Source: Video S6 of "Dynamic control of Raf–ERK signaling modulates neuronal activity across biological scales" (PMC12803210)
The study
The authors build opto-miniRaf, a light-controlled, AAV-delivered activator of the Raf-MEK-ERK pathway, and use calcium imaging to ask how ERK signalling relates to neuronal activity in culture and in mouse brain.

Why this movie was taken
It belongs to a set of paired before/after recordings of spontaneous activity. Dissociated primary rat cortical neurons carry opto-miniRaf and the calcium indicator jRCaMP1a (red, brighter when calcium rises), and were imaged at day 13 in vitro. If S6, they had been treated for 5 min with 1 µM K252a, a Trk receptor inhibitor, without blue-light stimulation. Single panel, widefield epifluorescence, 10× objective, recorded at 4 frames per second. The printed clock runs from 00:00 to 12:27 (apparently min:s). Scale bar 100 µm.

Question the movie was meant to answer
What does the spontaneous calcium activity of the culture look like under this condition, in which cells, how often, and how is it timed between cells?

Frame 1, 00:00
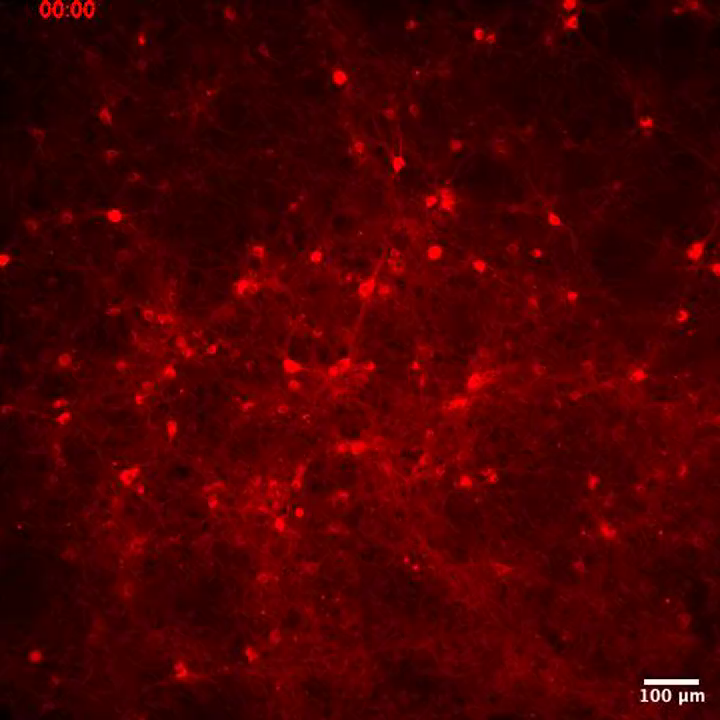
Cortical neurons from a dissociated rat brain have rebuilt a network here: scattered and clustered cell bodies, some with thick dendrites, sit in a dense mesh of fine neurites. By two weeks in vitro, such cultures usually have working excitatory and inhibitory synapses. Recurrent excitation can then recruit many neurons into a shared burst, which ends as inhibition, synaptic depression and slow potassium currents take over. Each burst opens voltage-gated calcium channels and NMDA receptors, and jRCaMP1a reports the calcium rise, smoothing rapid spikes into transients lasting around a second or more.

The same field of neurons appears in the paper's Movie S8 and not in the S5/S6 pair, so this is most likely Movie S7, the baseline recorded before K252a and blue light. Trk receptors are then unblocked and opto-miniRaf should be largely idle, so the movie shows how this culture fires before treatment.

For now, the neurons differ widely in jRCaMP1a signal: some somata are intense, many are faint, and the neurite mesh glows diffusely. One frame cannot separate high calcium from high indicator expression, and the most intense somata sit at the top of the display range, so they can hardly show a further rise. The network could be between bursts or within one; only changes over time will tell.

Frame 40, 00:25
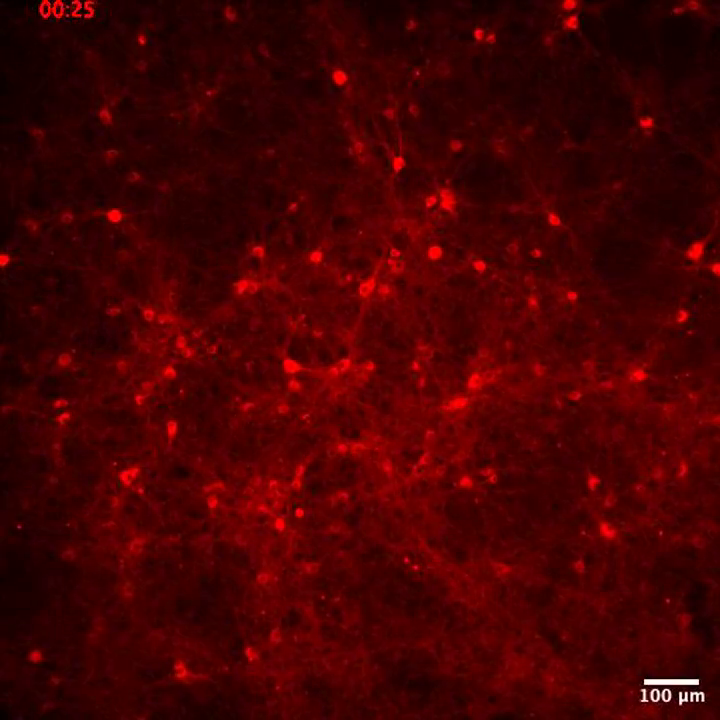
The network is already firing shared bursts. In the opening seconds jRCaMP1a falls in the right-hand paired soma above the central gap and in the right end of the central clump, by about a quarter of their resting signal, and in the mesh around them, so recording probably began in the tail of a burst.

Two new bursts follow, at about 00:18 and 00:22. Each raises most somata and the mesh within about a second, the second more strongly (mesh up about 18%, four in five somata clearly raised). Between them the mesh drops back to baseline, while the elongated soma to the clump's right and the spindle-shaped soma left of centre stay raised, so the network re-ignites before every neuron has cleared its calcium. By 00:25 the mesh is nearly down again and those cells still lag.

Recurrent excitation probably drives both bursts, and a five-second gap means that synaptic depression and slow potassium currents did not hold the network silent for long. The compact, intense somata look flat because their signal is clipped, which says nothing about whether they fired.

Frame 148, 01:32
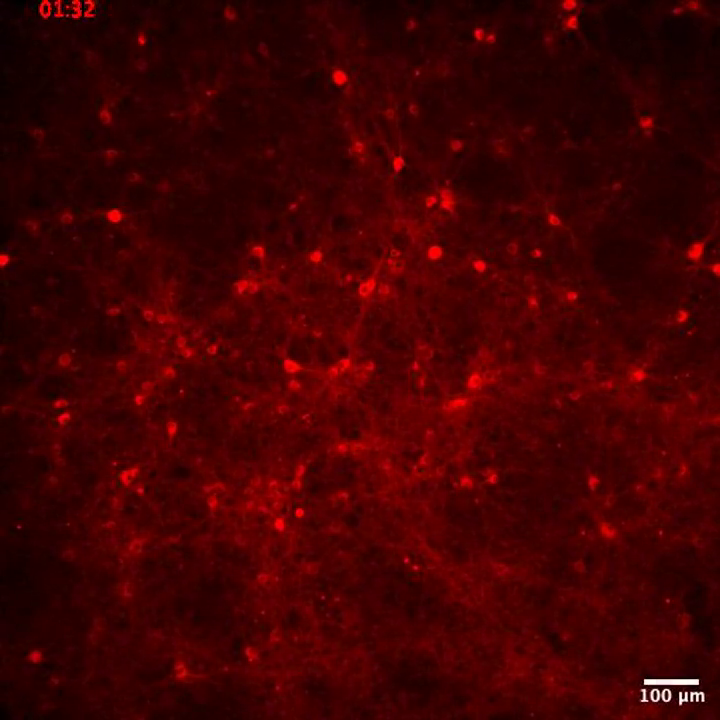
The network clears the 00:22 burst by about 00:30, then fires another shared burst at 01:09. jRCaMP1a rises across the mesh by about 14%, and about 85% of somata are recruited within roughly a second. The mesh loses half of its gain in about two to three seconds, while the elongated soma right of the central clump, the cell below the clump's left end and the spindle-shaped soma take five seconds or more. The slightly stronger spindle-shaped cell around 01:10 is therefore part of a network burst.

A weaker event near 00:55 lifts about 60% of somata but little of the mesh, and one cell in the lower-left cluster strongly, so recruitment is not all-or-none. The right-hand paired soma above the central gap also stays raised from about 00:43 to 00:52 while the mesh is quiet, which points to firing of its own, perhaps a higher intrinsic excitability or a private input.

By 01:32 the network is back in its low-calcium state. The pause between the two strong bursts was about 46 seconds, long enough for vesicle pools and slow potassium currents to recover, so re-ignition may then have waited on chance firing.

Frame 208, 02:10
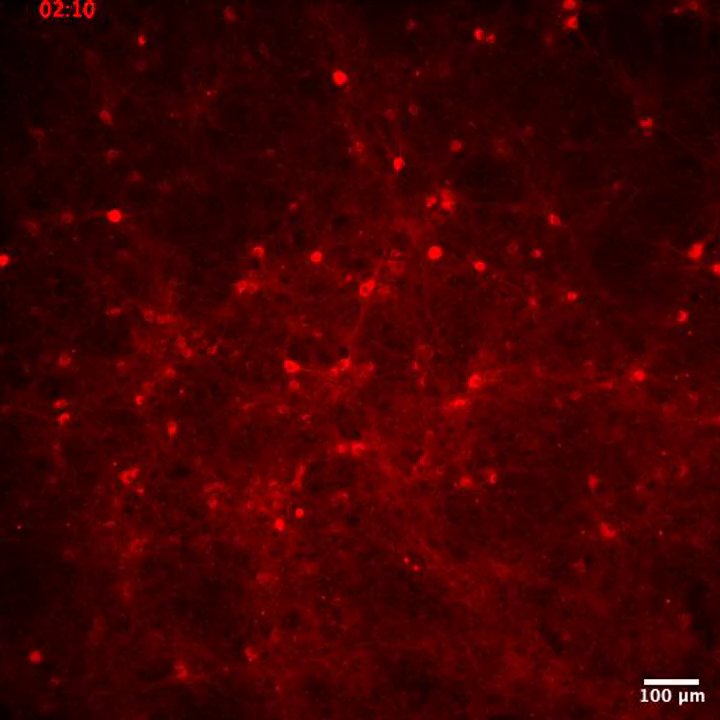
The network fires another shared burst at 01:34, moments after it looked quiet: jRCaMP1a rises about 15% across the mesh and clearly in nine of ten somata, then the mesh falls back within a few seconds. A weaker shared rise of about 6% follows near 01:58 and reaches roughly 60% of somata. Low calcium is therefore only the state between events.

Late in the interval the paired neurons above the central gap become active by themselves. The left soma rises by about 10% at 02:08 and the right by over 40% at 02:09, while the mesh and neighbouring clumps stay at baseline. Probably they fired spikes that opened voltage-gated calcium channels; shared input or direct coupling could link them, though the right cell has also been active without the network before, around 00:43 to 00:52. This activity could be the start of a wider event or local firing, and two cells rising together once cannot say which.

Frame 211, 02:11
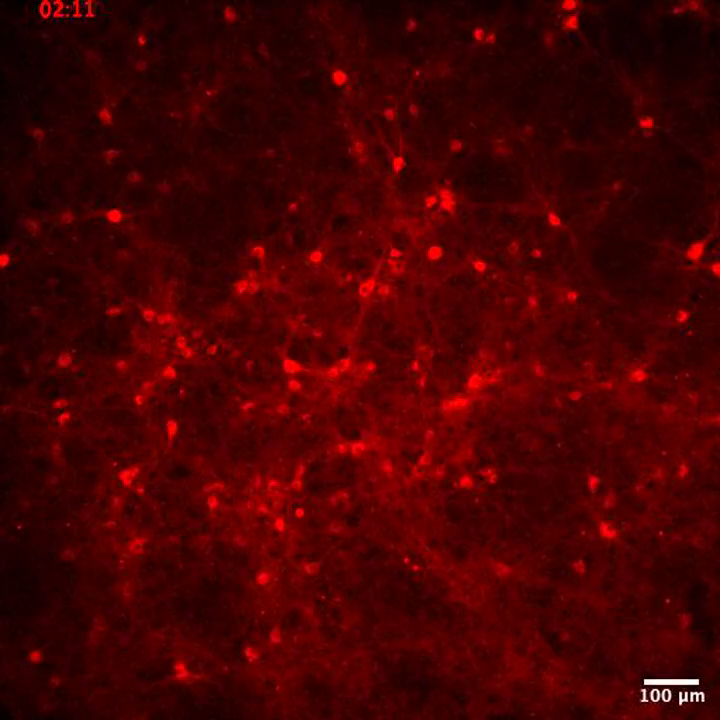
The network now fires a shared burst. Within about a second jRCaMP1a rises in about 90% of the somata across the roughly 1.3 mm field: the central clump and its bridging process, the spindle-shaped cell to its left, and previously faint somata near the upper and lower edges. The mesh brightens by about 11%, less than many cell bodies. Recruitment this fast and wide fits recurrent excitatory synapses driving spikes and calcium entry through voltage-gated channels and NMDA receptors; glial calcium waves, typically tens of micrometres per second, would be too slow.

The paired neurons above the central gap were already raised in the two to four seconds before. They may have helped to ignite the burst, but the right-hand one is also active when no burst follows, so a coincidence is as likely. Rises that range from a few per cent to over 30% between cells argue against a change of illumination. The compact, intense somata stay flat because they are clipped, so they neither support nor oppose that.

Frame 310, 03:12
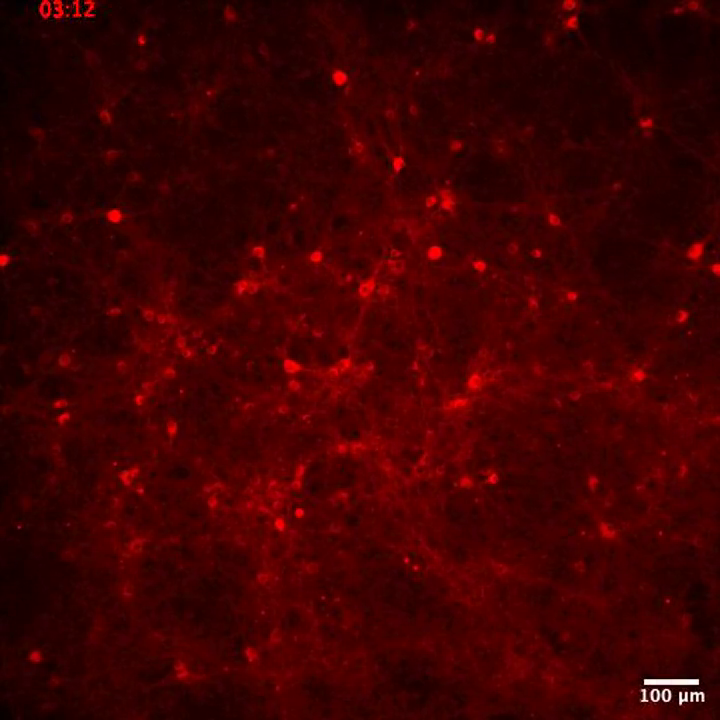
The burst ends unevenly, and the network is back in its low-calcium state by 03:12. The mesh loses more than half of its jRCaMP1a gain in two to three seconds, but the spindle-shaped soma, the cell below the left end of the central clump and the elongated soma to the clump's right remain well raised. At 02:18 about three quarters of the somata and the mesh rise again, more weakly, with a smaller ripple near 02:25. This looks like reverberation: residual excitation re-engages part of the network before depression and slow potassium currents silence it.

The right-hand paired soma goes on flickering to about 02:40 and again at 03:01, and a small soma near the upper edge shows its own transient at 02:35, so some neurons fire without the network. Several somata now look like rings around a dark centre, as expected from jRCaMP1a's nuclear export signal, which keeps it in the cytoplasm (PMC4846379).

Pumps and exchangers probably clear the load once firing stops. No strong burst follows the 02:18 rise in this interval, so the pause here has already lasted more than 50 seconds.

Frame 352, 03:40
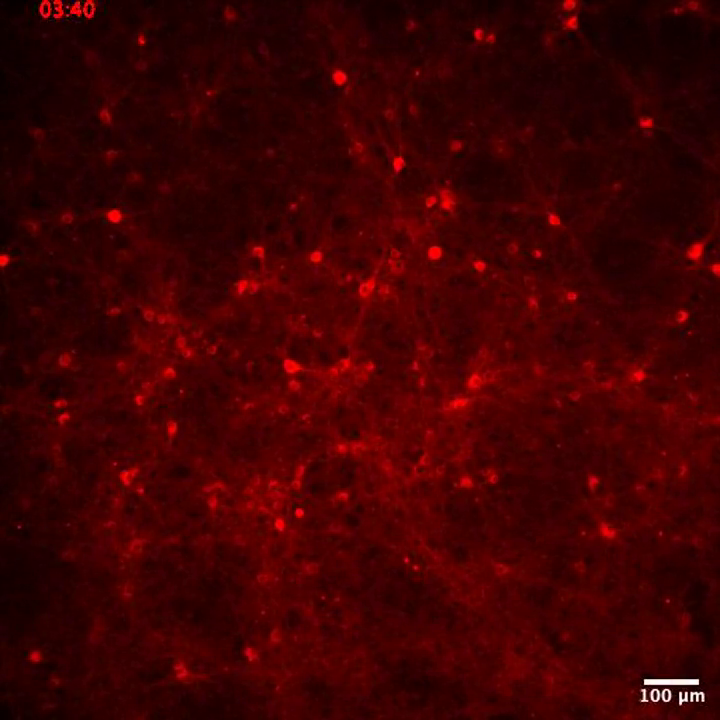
The network fires two shared bursts in this interval, at 03:15 and 03:38. In the first, about 64 seconds after the 02:11 burst, the mesh rises by about 12% within a second, but one cell in the lower-left cluster and the right end of the central clump reach their peak only at the next sample, so some neurons go on gathering calcium after the mesh has peaked. In the second, 22 seconds later, jRCaMP1a rises clearly in over 90% of somata, and the same lower-left cell gains over 40%.

Both are brief: the mesh is at or near baseline within about three to four seconds, and by 03:40 only the right end of the clump and a few other somata remain slightly raised. Synchronous calcium entry followed by pumping and exchange fits this shape.

Intervals of 64 and then 22 seconds show no fixed rhythm. Ignition probably depends on chance background firing once the network has recovered enough. The small soma right of and below the centre takes part in both bursts, so its fading is clearance after shared firing.

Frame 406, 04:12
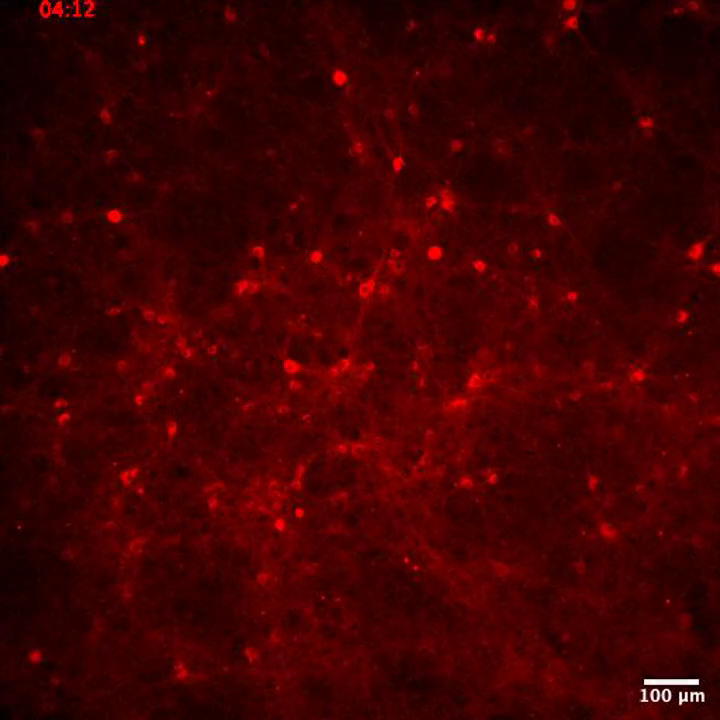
The network is between strong bursts for about half a minute. A weak shared rise of about 5% follows at 03:42, four to five seconds after the 03:38 burst, and may be a last reverberation; after that the central clump, its bridging process and the mesh stay near baseline.

The right-hand paired soma above the central gap is the exception. Its jRCaMP1a signal rises repeatedly, at 03:47, 03:53, 03:57 and 04:00, by up to about a third, while the mesh stays quiet; the right end of the central clump joins around 04:00. These are probably spikes in individual neurons that fail to recruit the rest. They show that background firing continues during the pause, but that one or two active cells are not enough for recurrent excitation to ignite.

By 04:12 the pause has lasted about 35 seconds. Vesicle pools should largely have refilled by then, though in cultured hippocampal networks depression after a burst can take up to about 30 seconds to clear fully (PMC4446271), so both recovery and sparse background firing may set its length.

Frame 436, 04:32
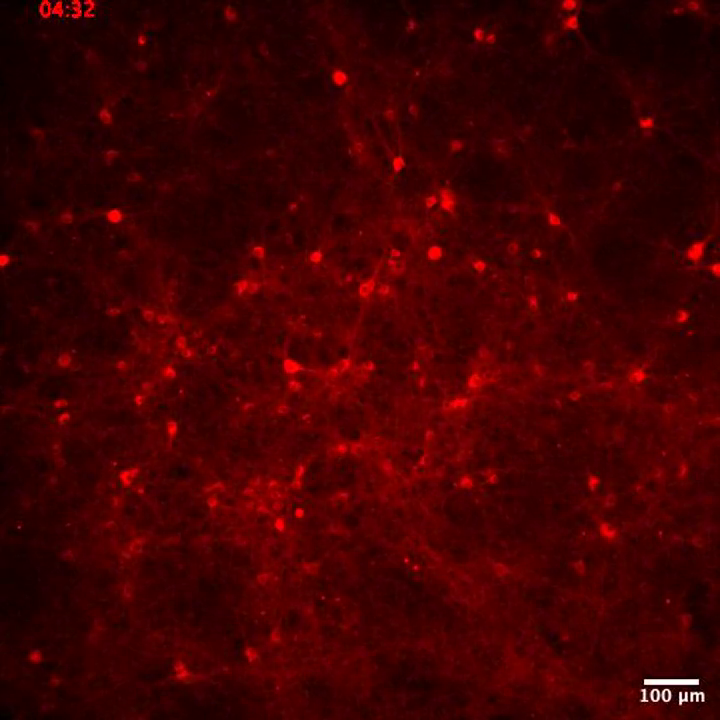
The network fires three shared bursts within 15 seconds, at 04:15, 04:21 and 04:30. The first raises jRCaMP1a by about 11% in the mesh and clearly in most somata. The second, six seconds later, lifts the central mesh as strongly but fewer somata, and is gone within about two seconds. The third, nine seconds after that, is the strongest of the group: the mesh rises about 17% and nearly every soma takes part. By 04:32 the mesh is close to baseline, while the lower-left cluster and the spindle-shaped soma still clear calcium.

Re-ignition after six seconds shows that depression and slow potassium currents need only partly recover. Mature rat cortical cultures can burst with pauses of about 7 seconds (PMC6742722). In small cultured hippocampal networks, a burst evoked 5 seconds after another is shorter than one evoked after 35 seconds (PMC4446271), and the weak second burst fits that. The strong third one does not, so the number of neurons close to threshold at each moment probably matters too.

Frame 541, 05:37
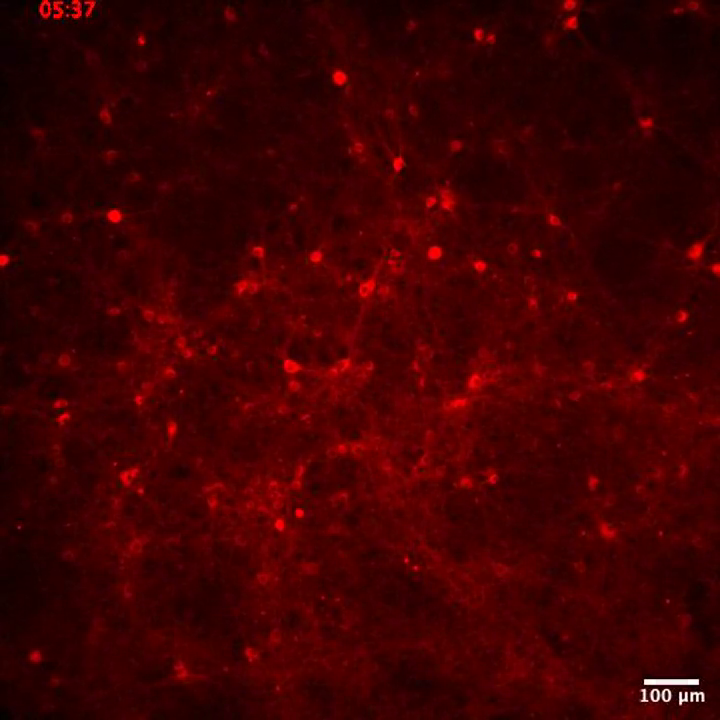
After the cluster of bursts the network is free of strong bursts for about a minute, but not silent. Two weaker shared events appear, at 05:20 and 05:34: jRCaMP1a rises about 7% across most of the mesh and in roughly 70% of somata, and fades in two to four seconds. Probably fewer spikes per neuron, or fewer neurons at threshold, carried these than the stronger bursts.

Between 04:52 and 05:12 the right-hand paired soma above the central gap fires again and again by itself, with rises of up to about a third; the right end of the central clump joins it around 04:56 to 05:01. Two cells that repeatedly rise together without the mesh may share an input or be synaptically linked.

The slow dimming of many weaker somata is shared by cells that otherwise behave differently, so gradual bleaching of the indicator is the likely cause rather than falling activity. The field does not drift and isolated somata keep their size, so focus is a poor explanation.

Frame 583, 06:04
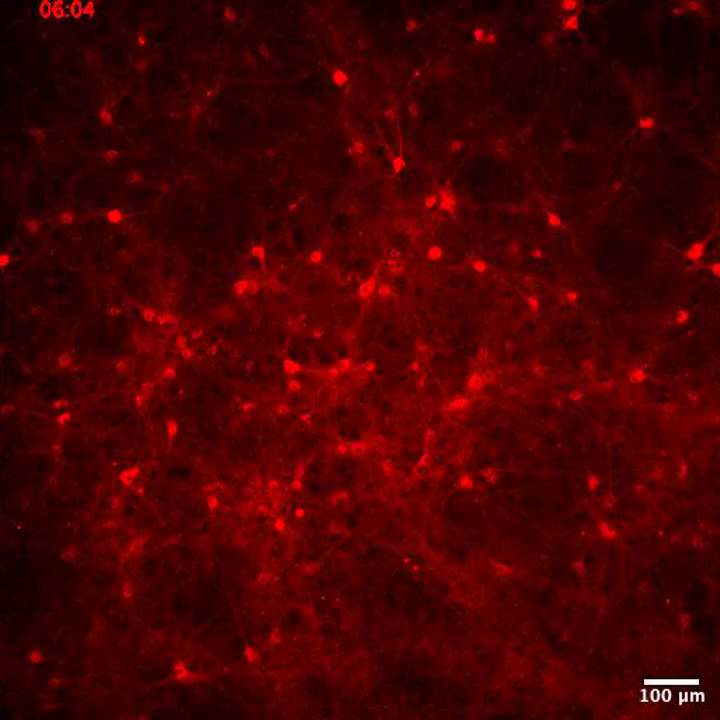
The network fires two shared bursts, at 05:39 and 06:04. The first begins about five seconds after the weak event at 05:34: jRCaMP1a rises about 15% in the mesh and in 80% of somata within about a second. The mesh loses half its gain in little more than a second, but the spindle-shaped soma and the cell below the left end of the central clump hold theirs for at least five seconds, so they probably keep firing or clear calcium slowly.

The second follows 25 seconds later, from a quiet network. By 06:04 the mesh has risen about 17% and over 90% of somata have joined, including both paired somata above the central gap, the right end of the central clump and faint somata toward the lower right. The mesh signal suggests calcium entry into dendrites and axons as well as cell bodies.

There is no visible ramp before the second burst, so chance firing probably crossed the threshold for recurrent excitation. The crisper fine processes at its peak may owe something to the video encoding, but the rise in cells and mesh is too large and too selective for that.

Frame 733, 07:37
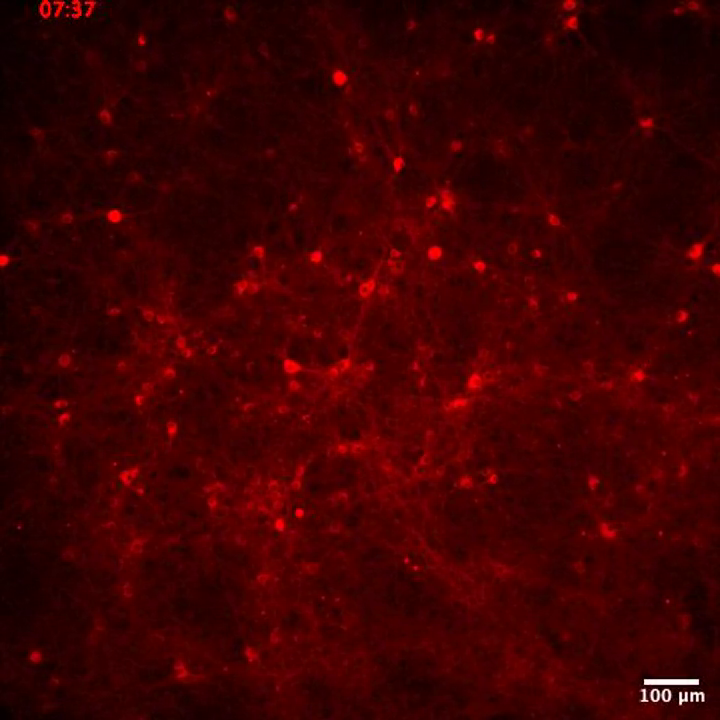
The 06:04 burst ends and the network stays free of strong bursts to 07:37. The mesh falls from about 17% above baseline to 1% within two to three seconds, while the spindle-shaped soma, the elongated soma and the small soma right of and below the centre take longer. Pumps and exchangers have probably cleared calcium after firing stopped, and ring-like somata reappear as the cytoplasmic signal falls.

Individual neurons remain active. One soma right of centre jumps by about a third at 06:25 and fades over five seconds with the mesh quiet, as expected of a spike train in a single cell. The right-hand paired soma above the central gap is raised during much of 06:28 to 07:13, and the right end of the central clump joins it from about 06:37 to 06:50. Weak shared ripples of about 5% pass at 06:29, 06:59 and 07:21.

Persistent firing in one or two cells and small ripples thus go on for over a minute without igniting a strong burst, so neither an active neuron nor a partial event is sufficient. The pause has already outlasted the usual recovery of vesicle pools, which suggests background excitation is now the limit.

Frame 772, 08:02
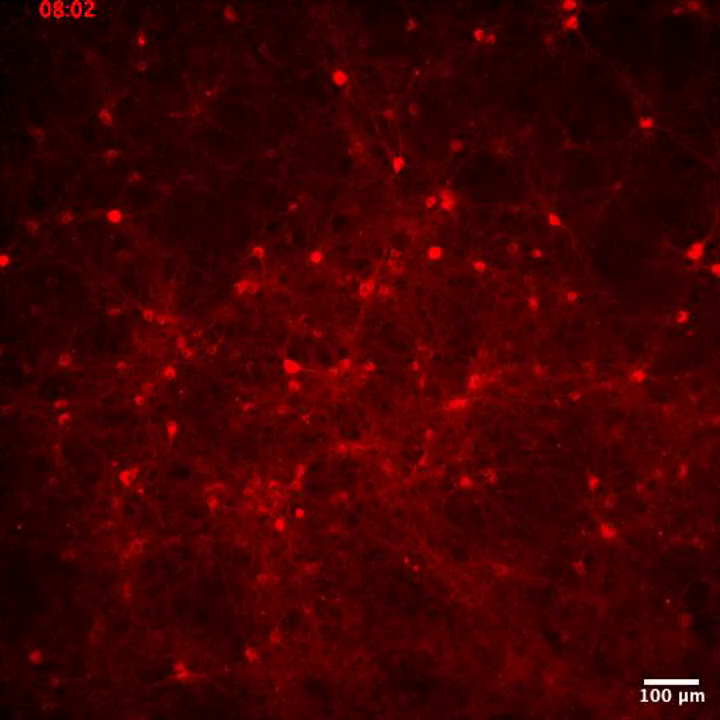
The network stays near baseline until about 07:59, then at 08:00 fires the strongest shared burst so far, 116 seconds after the last strong one. Within about a second jRCaMP1a rises about 21% in the mesh and clearly in over 90% of somata: both paired somata above the central gap, the central clump (its right end by over 40%), the cell below it, the upper central dendrites, and the clusters to the left and lower left. The mesh halves by 08:01 and is close to baseline by 08:02, while the lower-left cluster and the small soma right of and below the centre still carry calcium. So the processes that look strong at 08:02 are the tail of a burst.

The right end of the central clump was already raised by about 20% for five seconds beforehand. It may have been firing and helped to bring the network to threshold, but one such lead is only suggestive.

The longest pause so far precedes the largest burst, which would fit fuller recovery of vesicle pools and potassium currents, though a single case cannot establish it.

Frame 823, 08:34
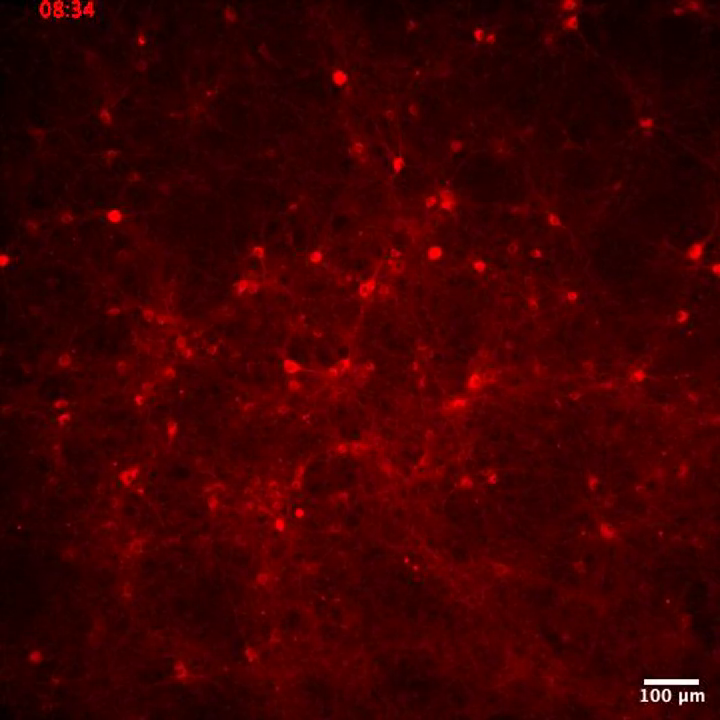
The network recovers from the 08:00 burst and fires no further strong burst by 08:34. The mesh is at baseline by about 08:03. The spindle-shaped soma, the cell below the left end of the central clump and part of the lower-left cluster take five to ten seconds longer, as if they had a larger calcium load, slower extrusion or a few extra spikes.

A weak shared rise of about 6% at 08:05, clearest in the left-hand paired soma and the right end of the clump, interrupts the decay. Like the 02:18 rise after the 02:11 burst, it could be reverberation that fails to re-ignite the network. Another ripple near 08:12 is smaller still.

The right-hand paired soma, so often active alone, is quiet here, and from about 08:15 to 08:34 the mesh barely varies. Such a calm after the largest burst would be expected if depression and slow potassium currents had been driven hard. The falling signal of somata and processes follows the course of calcium clearance, and the field shows no focus shift that would explain it.

